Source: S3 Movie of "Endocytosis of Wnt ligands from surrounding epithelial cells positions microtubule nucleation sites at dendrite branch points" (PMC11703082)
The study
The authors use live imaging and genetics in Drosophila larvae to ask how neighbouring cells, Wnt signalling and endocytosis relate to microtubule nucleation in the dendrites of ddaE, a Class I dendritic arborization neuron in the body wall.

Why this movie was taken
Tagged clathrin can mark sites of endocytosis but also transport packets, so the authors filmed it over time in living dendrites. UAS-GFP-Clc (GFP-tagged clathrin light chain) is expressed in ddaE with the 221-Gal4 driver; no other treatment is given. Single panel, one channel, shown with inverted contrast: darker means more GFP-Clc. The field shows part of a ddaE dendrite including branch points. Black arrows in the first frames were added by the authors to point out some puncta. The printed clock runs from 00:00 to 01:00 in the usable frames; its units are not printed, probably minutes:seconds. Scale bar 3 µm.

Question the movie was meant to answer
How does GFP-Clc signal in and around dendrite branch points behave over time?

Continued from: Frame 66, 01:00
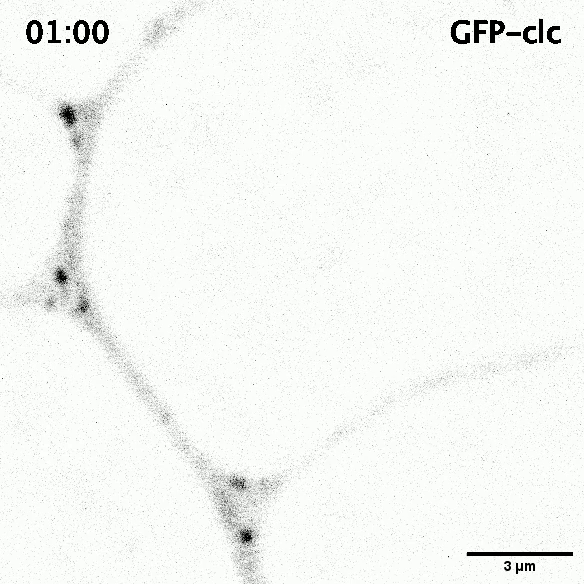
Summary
Clathrin in this ddaE dendrite behaves as two populations: anchored assemblies, strongest at branch points, and mobile structures that jostle within them or travel between them. One GFP-Clc punctum at each of the upper and middle junctions, and one just below the lowest, keeps its site from 00:00 to 01:00. Their signals fade and recover together, abruptly at 00:14 and 00:44, which is defocus rather than coat turnover. Two much fainter spots also stay fixed, one in each shaft. The rest of the lowest junction's clathrin rearranges repeatedly, with a new punctum at 00:15.

From 00:23 one structure leaves this junction, probably sheds a weak spot, stalls halfway along the shaft by 00:29, restarts after 00:32 and reaches the middle junction by 00:36. A second leaves around 00:37, turns back by 00:41 and stalls. A third probably leaves at 00:46 and reaches a still spot beside the middle junction by 00:53; one of the two then rebounds while another structure probably crosses the junction and runs up the next shaft to stall short of the upper junction by 00:57. If the clock reads seconds, runs of about 0.8–1.2 µm per second suit motor-driven cargo, probably coated endosomes or transport packets.

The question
GFP-Clc is both persistent and mobile at branch points. The three arrowed puncta stay within roughly 0.2 µm of their sites, apart from a slightly larger apparent shift of the upper one when most blurred, as the frames at 00:00, 00:14, 00:29, 00:44 and 01:00 show. Neighbouring puncta shift, overlap and separate, and some leave: 00:23–00:27, 00:32–00:36, 00:37–00:39 and 00:47–00:57 show this best.

The movie answers the behavioural question clearly for this dendrite over one minute of its clock, but only partly addresses function. Persistence argues against these three puncta being moving packets and fits lasting endocytic sites, yet anchored coated endosomes would look alike. Companion movies from the same study favour the first reading: stationary RFP-Clc puncta coincide with the plasma-membrane adaptor AP2α, and GFP-Clc puncta hold branch points for 90 min. This movie itself, without an uptake marker, cannot show endocytosis, Wnt signalling or nucleation.

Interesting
1. A carrier reverses within one shaft (00:39–00:41), and weaker ones probably do so too (00:33–00:37). Mature Drosophila dendrites have almost all minus-end-out microtubules (PMC7067398), so opposing motors are likelier than mixed tracks; Golgi outposts in Drosophila dendrites are moved outward by dynein and inward by kinesin-1 (PMC8205063). The reversal is fairly certain; the mechanism is not. Reducing dynein or kinesin-1 while imaging GFP-Clc, with EB1 comets to confirm polarity, would test this.

2. Two pauses coincide with faint spots fixed in the shafts: the second carrier's stall from 00:41, and the upper follower's from 00:29 to 00:36. Both spots are present from the start, yet other carriers pass them, so any tether is not an obligatory stop. A resident organelle or a small clathrin patch might catch cargo. Confidence is low; longer two-colour movies with organelle or microtubule markers could map pauses.

3. Anchored puncta hold still while nearby clathrin moves, and none visibly releases a carrier. They may be a distinct membrane-bound class whose coat could still be turning over, like the persistent endocytic zones of hippocampal dendrites (PMC8813055). Stability is well supported; identity is not settled by this movie. Bleaching single puncta would measure clathrin exchange, while AP-2, Rab5 and plasma-membrane markers, with acute dynamin block, would separate pits from endosomes.

